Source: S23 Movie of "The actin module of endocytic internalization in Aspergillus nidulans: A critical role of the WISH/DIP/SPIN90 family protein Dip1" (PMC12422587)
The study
The authors tag actin reporters and endocytic proteins with fluorescent proteins in this filamentous fungus, film living hyphae (tubular cells that grow at the tip), and delete or inactivate individual genes to test their part in endocytosis. Earlier work showed that endocytosis occurs at cortical actin patches, concentrated in a collar just behind the hyphal tip.

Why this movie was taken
It compares two proteins linked to branched actin in the same cells. Green is verprolin (Vrp1-GFP, spelled Vpr1 on screen), a regulator of proteins that activate Arp2/3. Red (label magenta-red) is ArpC1-mCherry, a subunit of the Arp2/3 complex, which makes branched actin. Yellow means both signals overlap. One merged panel; no deletion or drug treatment is mentioned. The printed clock runs from 00.000 to 36.400, apparently seconds and milliseconds, although the caption says min:sec and 0.2 fps; the frame interval is therefore uncertain. No scale bar is visible in the frames supplied.

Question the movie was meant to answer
Where is each protein found, and how do the two signals compare in place and time?

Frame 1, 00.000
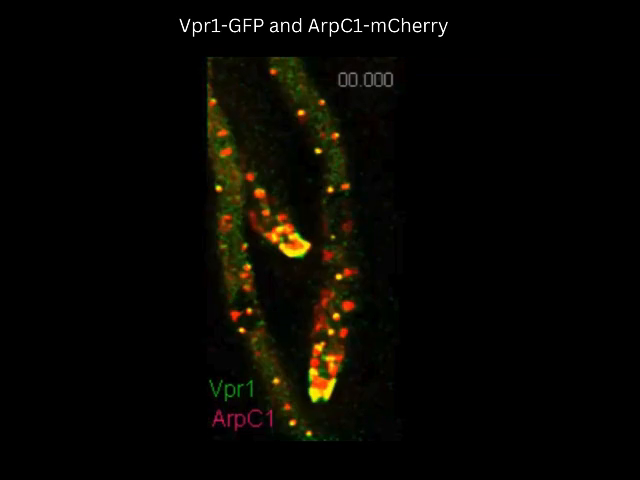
These hyphae grow by delivering secretory vesicles to the apex, while endocytosis just behind it retrieves membrane and proteins for recycling. In work on fungi generally, each endocytic site recruits WASP-family activators, with verprolin as their partner. These switch on Arp2/3, and the resulting branched actin drives the membrane inward against turgor before the patch disassembles. Labelling Vrp1 together with the Arp2/3 subunit ArpC1 asks whether regulator and actin nucleator share the same patches, and whether one arrives or leaves first.

The endocytic machinery is already strongly polarized: the two hyphal tips in view concentrate both proteins in dense, partly fused cortical patches, which thin to scattered puncta farther back. The shorter tip carries an almost continuous crescent around its end, with Vrp1 extending slightly beyond ArpC1 on the outer side, perhaps because Vrp1 stays nearer the plasma membrane. Behind the tips, some puncta contain both proteins, while others are mostly ArpC1, often larger and less compact. The latter are probably later patches that have lost Vrp1, with branched actin persisting or moving inward, but one frame cannot give that order, and sequential capture of the channels could mimic small offsets. Vrp1 also forms a faint cytoplasmic haze, probably an unassembled pool.

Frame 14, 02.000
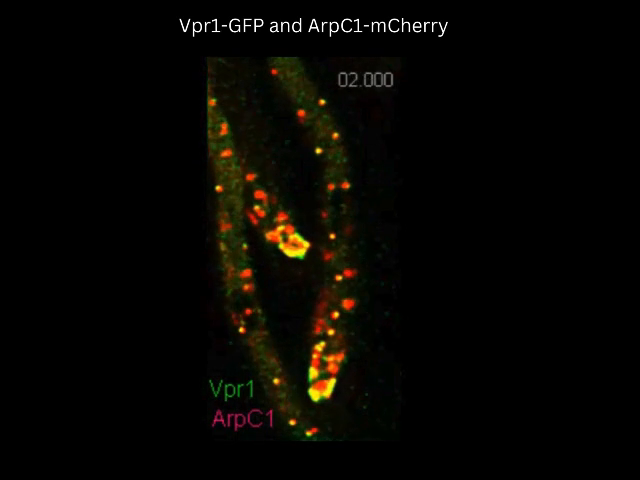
Individual patches now show an order: Vrp1 leaves while ArpC1 remains, which supports the earlier guess that ArpC1-dominated patches are late ones. In the subapical hyphae, several patches that began with both proteins lose most of their Vrp1 but stay bright in ArpC1, including one on the inner side of the long hypha's upper bend. Elsewhere, two ArpC1-rich patches, one behind the long hypha's tip and one in the neighbouring hypha, fade almost completely, as expected if branched actin is dismantled after Vrp1 has gone. Probably Vrp1 and its WASP-family partner are released once nucleation is under way, leaving Arp2/3 in the existing network.

Assembly continues meanwhile: a weak spot midway along the long hypha brightens in Vrp1 and ArpC1 together. It already held both when filming began, so it cannot show which arrived first. Both tips keep their dense patch clusters; two clock units are too short to judge extension, and crowding there hides individual turnover.

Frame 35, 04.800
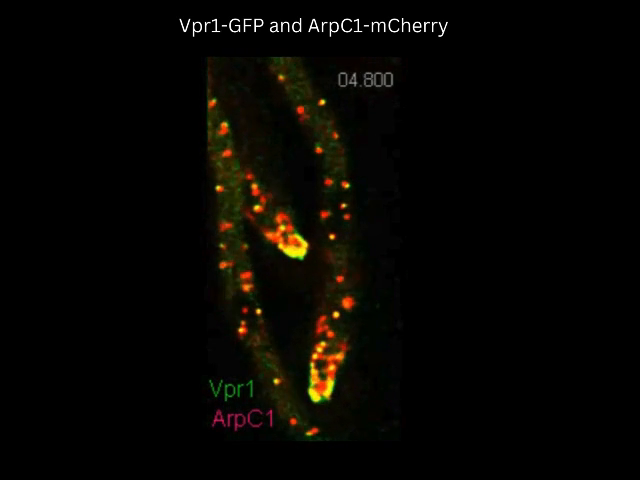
New endocytic sites start in more than one way. On the outer side of the long hypha's midregion, a faint Vrp1-rich spot at 02.400 contains both proteins by about 03.200, so Vrp1 probably leads there, but by less than about one clock unit. In the neighbouring hypha, a patch on its inner side gains both proteins almost at once near 02.800. Both fit Vrp1 helping WASP-family activators switch on Arp2/3 soon after it arrives.

The end of the sequence is clearer than its start. Several mature patches keep ArpC1 while losing Vrp1. Behind the long hypha's tip, one does so as its older, ArpC1-rich neighbour spreads slightly and fades, consistent with network dismantling. Other sites keep both proteins throughout, so patches are at different stages.

A few ArpC1-rich spots appear and stay put without obvious Vrp1, including one on the long hypha's outer side at 04.400. They may be sites with little Vrp1, or late patches entering the focal plane. Both tips keep their Vrp1-rich outer edge, and patches behind the long hypha's tip rearrange, suggesting continued turnover there.

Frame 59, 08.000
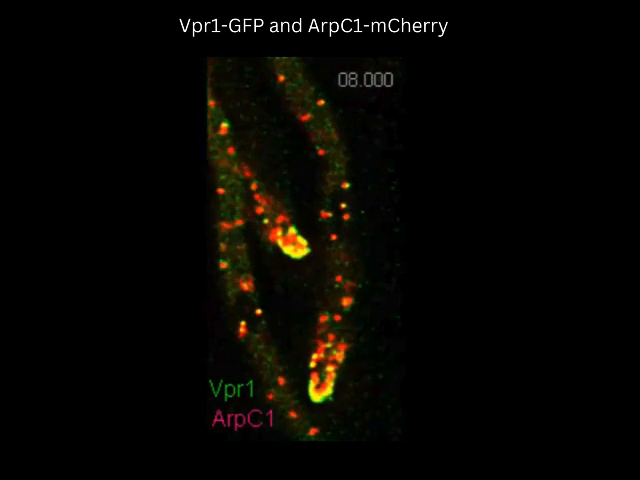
Vrp1 leaving while Arp2/3 stays is now a repeated step: patches at separate sites convert from both proteins to mostly ArpC1. The clearest are in the long hypha, one just behind its tip cluster and a compact one farther back, which keeps Vrp1 until about 06.800 and has lost most of it by 07.200.

Movement follows release. In the neighbouring hypha, a patch near the lower end loses Vrp1 by 03.200, holds its place as an ArpC1-only patch, and then shifts by more than its own width from about 06.000. While patches hold Vrp1 they stay still. This fits an actin-coated vesicle coming free of the cortex after Vrp1 has gone, though inward motion of the network could look similar.

The start of a site is also cleaner here. Behind the short tip, a faint Vrp1-only spot appears around 06.800, strengthens, then gains ArpC1 by 08.000, supporting Vrp1 arriving first there.

At the late end, two adjoining ArpC1-rich patches in the neighbouring hypha merge or overlap, then become diffuse, probably as their actin disassembles. A few patches keep Vrp1 throughout, so lifetimes vary or some sites stall. The apical crescents persist, with ArpC1 reorganizing inside them.

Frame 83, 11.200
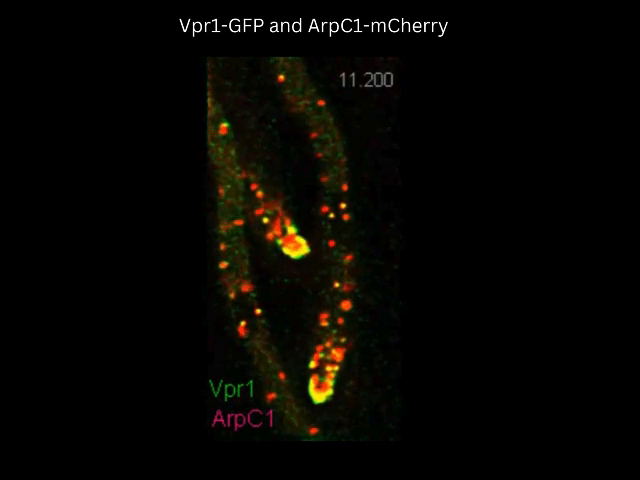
Two new endocytic sites assemble in the long hypha, both with Vrp1 ahead of Arp2/3. In its midregion, a faint Vrp1 spot beside an ArpC1-rich patch gains ArpC1 by about 09.600 and stands as a separate two-protein patch by 11.200. Farther toward the tip, another Vrp1 spot, weak at 09.600, contains both proteins by 10.400. Arp2/3 therefore follows within about a second if the clock reads seconds, in keeping with Vrp1 helping to activate it.

Older sites advance too, and again ArpC1 moves only after Vrp1 has gone. A patch on the outer side of the long hypha sheds its Vrp1 by 08.800 while ArpC1 remains. The compact midregion patch that lost Vrp1 at 07.200 slides tipward from about 08.400 by more than its own width. On the inner side of the upper bend, an ArpC1-only patch shifts along the hypha and then fades, and several in the neighbouring hypha move or vanish. Probably these are actin-coated vesicles released from the cortex and losing their coats.

Behind the short tip, ArpC1 disperses and regroups while its Vrp1-rich cap persists, so patch turnover continues within a stable polarized zone. The two-protein spot there has not yet lost its Vrp1.

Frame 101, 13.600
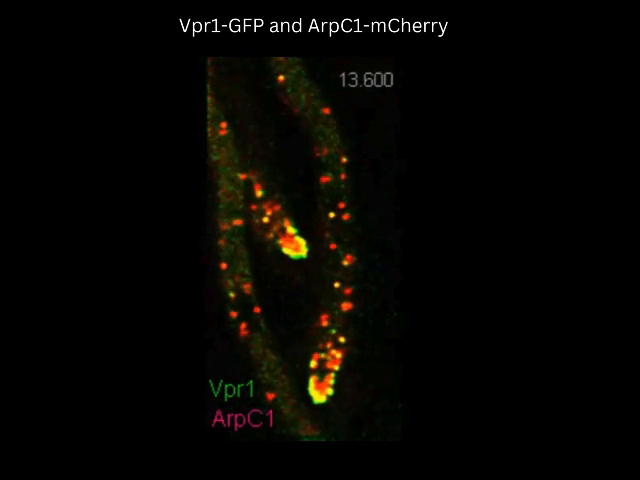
Vrp1 release now sweeps through sites of different ages, each time leaving Arp2/3 behind. In the long hypha's midregion, an outer-side patch holding both proteins has become mostly ArpC1 by 12.400; in the neighbouring hypha, several others make the same switch by about 12.800.

The ArpC1 patches left behind become mobile before they go. On the inner side of the long hypha's midregion, a bright one leaves its two-protein neighbour at about 10.400, moves away from the tip by more than its own width, then dims at 12.800 and is gone by 13.200. On the outer side, another travels away from the tip from 11.600, while a third at the upper bend moves steadily tipward. Opposite directions argue against drift of the cell and fit vesicles released from the cortex, although sliding along it is possible. Loss of the signal within about one clock unit suggests rapid actin dismantling, or departure from focus.

New sites replace them. Behind the short tip, a faint Vrp1 spot strengthens through 12.800 and is richer in ArpC1 by 13.600. At the outer upper bend, a faint Vrp1 spot holds both proteins by 13.600, and farther tipward a spot emerging beside an older ArpC1 patch at 12.400 soon contains both. The two-protein spot behind the short tip still retains Vrp1, so release is not equally timed everywhere. Both apical caps persist.

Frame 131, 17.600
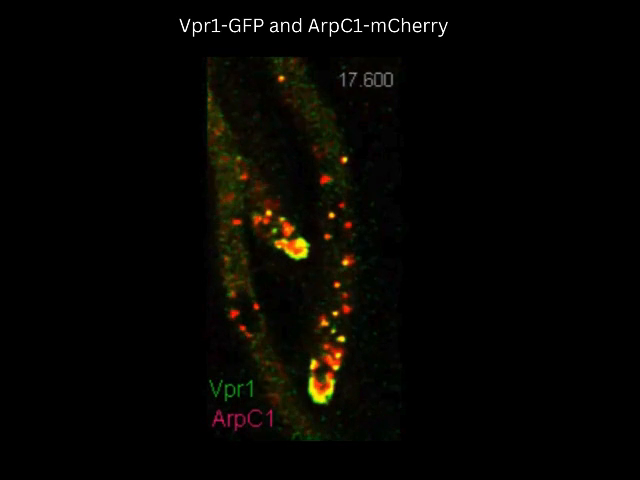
The interval from Vrp1 arrival to Arp2/3 assembly varies between sites. In the long hypha, behind the tip cluster, a faint Vrp1-only spot appears by 15.600 and holds both proteins by 16.800, matching the earlier delay of about a second. Yet a Vrp1-rich spot nearer the tip stays that way throughout, and one behind the short tip strengthens from 15.600 without clearly gaining ArpC1 by 17.600. Vrp1 is therefore probably not enough to start branching on schedule; such sites may await active WASP-family protein or another partner.

Release is also uneven: behind the short tip, one of two adjacent two-protein spots sheds Vrp1 by 15.600 while the other keeps it.

Dismantling then clears several ArpC1-only patches from the neighbouring hypha. At the long hypha's upper bend, the patch that was moving tipward vanishes by 15.600, consistent with a vesicle losing its actin coat, although leaving focus is possible. Both Vrp1-edged apical caps persist. Since the start their front edges have crept forward by several percent of the cap's width, while patches farther back stay in place, so the tips are probably growing slowly.

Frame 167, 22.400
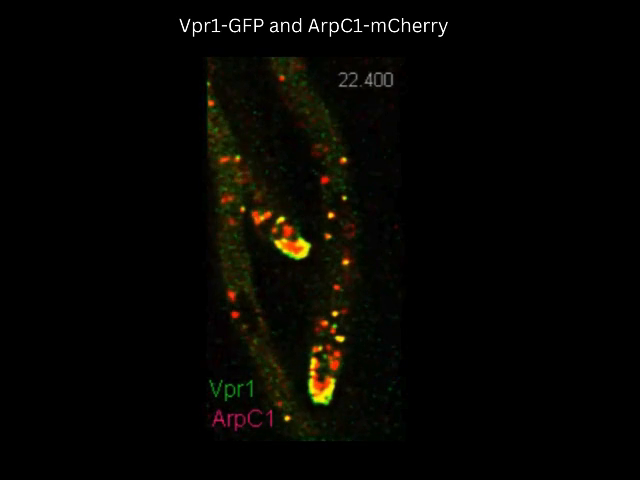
Sites that looked stalled now go through the sequence. Behind the short tip, the Vrp1-rich spot noted earlier gains ArpC1 gradually, holds both proteins by 20.800 and is mostly ArpC1 by 21.600. Waiting for Arp2/3 took about five seconds from its strengthening at 15.600, if the clock reads seconds, but Vrp1 release followed within about one. The waiting spot near the long hypha's tip, Vrp1-rich since about 12.000, also becomes mostly ArpC1 by 22.400, as a Vrp1-rich spot stands beside it, probably a new site. This suggests that the early, Vrp1-rich phase is a variable step, perhaps ending when enough WASP-family activator is in place.

On the long hypha's outer side, a new Vrp1 spot appears by about 20.000 and contains some ArpC1 by 22.400. Nearby, a compact ArpC1 patch that had shifted along the hypha loosens at 20.000 into a broad, dim smudge, consistent with dismantling or with actin leaving focus.

Near the neighbouring hypha's lower end, two spots emerge ArpC1-rich, and one then shows both proteins about a second later. This does not fit a strict Vrp1-first order, though entry into focus could explain it. Both apical caps persist and continue to edge forward.

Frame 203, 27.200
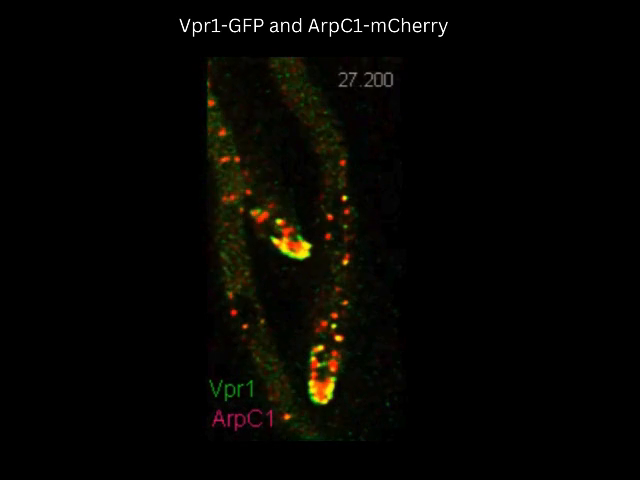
Vrp1 release dominates this interval, and at single sites it is usually quick. The outer-side patch near the upper bend loses most of its Vrp1 between 22.400 and 23.600, and one behind the long hypha's tip cluster between 23.600 and 24.800. Of two neighbouring two-protein patches on the inner side, one takes longer, from 23.600 to 26.000, and the other falls after 26.400; both hardly move while Vrp1 leaves. Release thus takes about one to two and a half clock units once begun, while the time before it differs far more: the outer-side site that began at about 20.000 still holds both proteins, about seven seconds later if the clock reads seconds.

Actin dismantling can be equally fast: the compact ArpC1 patch on the inner side is already dim and diffuse by 23.200 and soon gone.

New starts disagree about order. On the outer side, one spot is Vrp1-rich by 26.400 with little ArpC1, while its neighbour toward the bend is ArpC1-rich by 26.800 with little Vrp1. At another outer-side site, ArpC1 lies next to a Vrp1-containing spot by 27.200: either the network is separating from its regulator, or two patches overlap. Behind the short tip, Vrp1 strengthens at the edge of an ArpC1-rich cluster by 26.400, probably a new site. Both apical caps persist.

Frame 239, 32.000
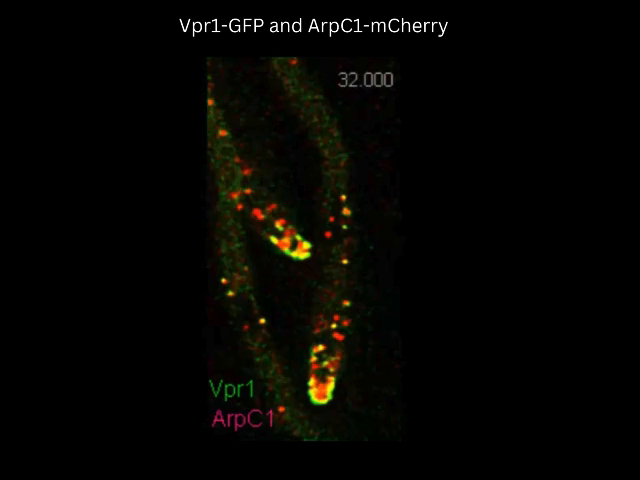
The neighbouring hypha starts a new round of endocytic assembly near its lower bend. A faint Vrp1-rich spot at 28.000 gains ArpC1 by about 29.200, again with Vrp1 leading, while a second site beside it shows ArpC1 first, at 29.200, and both proteins by 30.000. The adjacent older ArpC1 patch is gone by 31.200. A nearby spot is ArpC1-rich from 27.600 to 28.800 and only then brightens in Vrp1, so the order is not uniform, unless sites overlap or ArpC1 enters focus first.

Release continues elsewhere: a two-protein patch just behind the long hypha's tip cluster loses its Vrp1 by 30.400, as does one at the rear of the short tip's cluster. Patches that lost Vrp1 earlier are now on the move: the one at the outer upper bend shifts and is gone by 30.800, and an inner-side one slides along the hypha, probably on vesicles freed from the cortex. On the outer side, the paired spots noted at 27.200 resolve: the ArpC1 patch disappears while its two-protein neighbour stays, favouring two sites of different ages. A Vrp1-rich spot nearby still holds little ArpC1 more than five seconds after it appeared at 26.400, if the clock reads seconds.

Inside the short tip's cap, ArpC1 breaks into more separate patches, while the Vrp1 edge persists.

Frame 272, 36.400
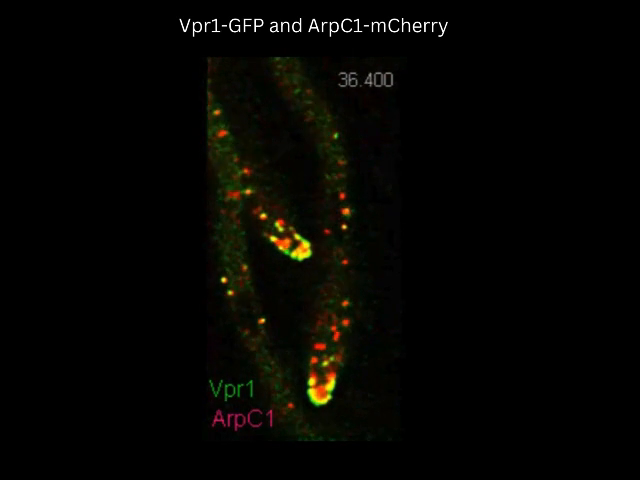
The closing interval completes the sequence at a waiting site: the long hypha's outer-side spot that held mostly Vrp1 at 32.000 gradually gains ArpC1 and clearly contains both proteins from about 34.400, some eight clock units after it appeared, so its Arp2/3 assembly was delayed, not abandoned. In the neighbouring hypha, a faint spot clearly Vrp1-rich at 33.200 holds a similar share of ArpC1 by 36.400, a weak case for Vrp1 leading. At the outer upper bend, a fresh Vrp1-rich spot appears by 36.400. At the rear of the short tip's cluster, a two-protein site forms beside an ArpC1 patch as that patch fades, probably a new site next to an old one.

Vrp1 release dominates in the long hypha. Several outer-side patches and one at the rear of its tip cluster become mostly ArpC1. Of two inner-side ArpC1 patches, one disappears by 35.200 while the other slides away from the tip and dims; an ArpC1 patch at the neighbouring hypha's lower end also shifts steadily before stopping. Such movement after Vrp1 loss again suggests actin on internalized vesicles.

Three two-protein patches in the neighbouring hypha barely change, so lifetimes remain variable. Both Vrp1-edged caps persist. Over the whole movie their fronts have advanced by roughly a tenth of the cap's width while patches farther back kept their places, so both tips probably grew, slowly.

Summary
Endocytosis in these hyphae runs as many short, unsynchronized cycles of actin assembly, densest at the two tips and sparser behind them. Each patch passes through a still phase with both proteins and a later phase with ArpC1 alone. Vrp1 stays about 5 to 20 clock units (typically 9), then drops within about one (06.800–07.200, 22.400–23.600). ArpC1 outlasts it, typically by 6 to 7 units. While Vrp1 is present, patches hardly move; afterwards most ArpC1 patches hold for a few units, shift along or off the cortex in either direction, and vanish (08.400–15.200, 10.400–13.200). This fits Vrp1 helping WASP-family activators switch on Arp2/3 at the cortex, then leaving before an actin-coated vesicle comes free and loses its coat; activators, membrane and scission were not imaged. Vrp1 often appears first, but not always. New sites continually replace old ones, so the polarized pattern persists while both tips creep forward by roughly a tenth of the cap's width.

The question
Both proteins occupy cortical patches concentrated at the tips, with Vrp1 also in a faint cytoplasmic pool. They overlap for only part of each patch's life, because Vrp1 leaves earlier; this departure is the movie's clearest answer. Arrival order is only partly answered. At about half of the resolvable starts Vrp1 leads, usually by no more than about 1.5 units (06.800–08.000, 15.600–16.400); others start together, and several, mostly in the neighbouring hypha, are ArpC1-rich first (19.200, 27.600–29.200). In budding yeast, WASP then Vrp1 arrive before type I myosin and robust actin assembly [PMC5559269], so a short Vrp1 lead is expected; focus, brightness and sequential capture could hide or reverse it. At the caps, Vrp1 extends slightly beyond ArpC1 on both flanks and at the front, so a simple channel shift cannot explain it; budding yeast holds its Las17–Vrp1 complex at the invagination base [PMC10011730]. The clock probably reads seconds: images are 0.4 apart, and ArpC1 patches last as long here as in the study's ArpC1-GFP movie (about 12 units against 14 s). Both signals dim over time, ArpC1 more, but asynchronous losses and fresh Vrp1 spots argue against bleaching as the cause of Vrp1 release.

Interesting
First, patches fill the extreme apex, not only a collar behind it, while both tips advance slowly. In Neurospora, such caps mark slow tips, and a subapical collar forms as elongation speeds up [PMC12387980]; these may be in that slow phase. Confidence is moderate that the tips advance, low on the link to cap shape, because the movie is short and unscaled. Longer imaging with a secretory-vesicle marker could relate the two.

Second, the Vrp1-rich phase is variable: one site behind the short tip waited from 15.600 to about 20.800, one near the long tip from about 12.000 to 21.600, and one on the long hypha's outer side from 26.400 to about 34.400. Yeast work shows that actin assembly starts only once WASP and WIP (Vrp1) reach a threshold [PMC5559269], so these sites may be below it or lack a partner. Confidence is moderate that waits vary, low on the cause. Tracking many patches with Vrp1 and tagged WASP, then partially depleting WASP, would test it.

Third, loss of Vrp1 comes before movement. Among 31 patches followed through Vrp1 loss, almost all were still before it and about three quarters later moved more than half a spot's width, usually several units after it. Vrp1 departure may mark commitment to internalization. Confidence is high in the order, moderate to low that motion means scission, because cortical sliding or focus changes could look similar. Fast volume imaging with labelled cargo and a scission marker would distinguish these.

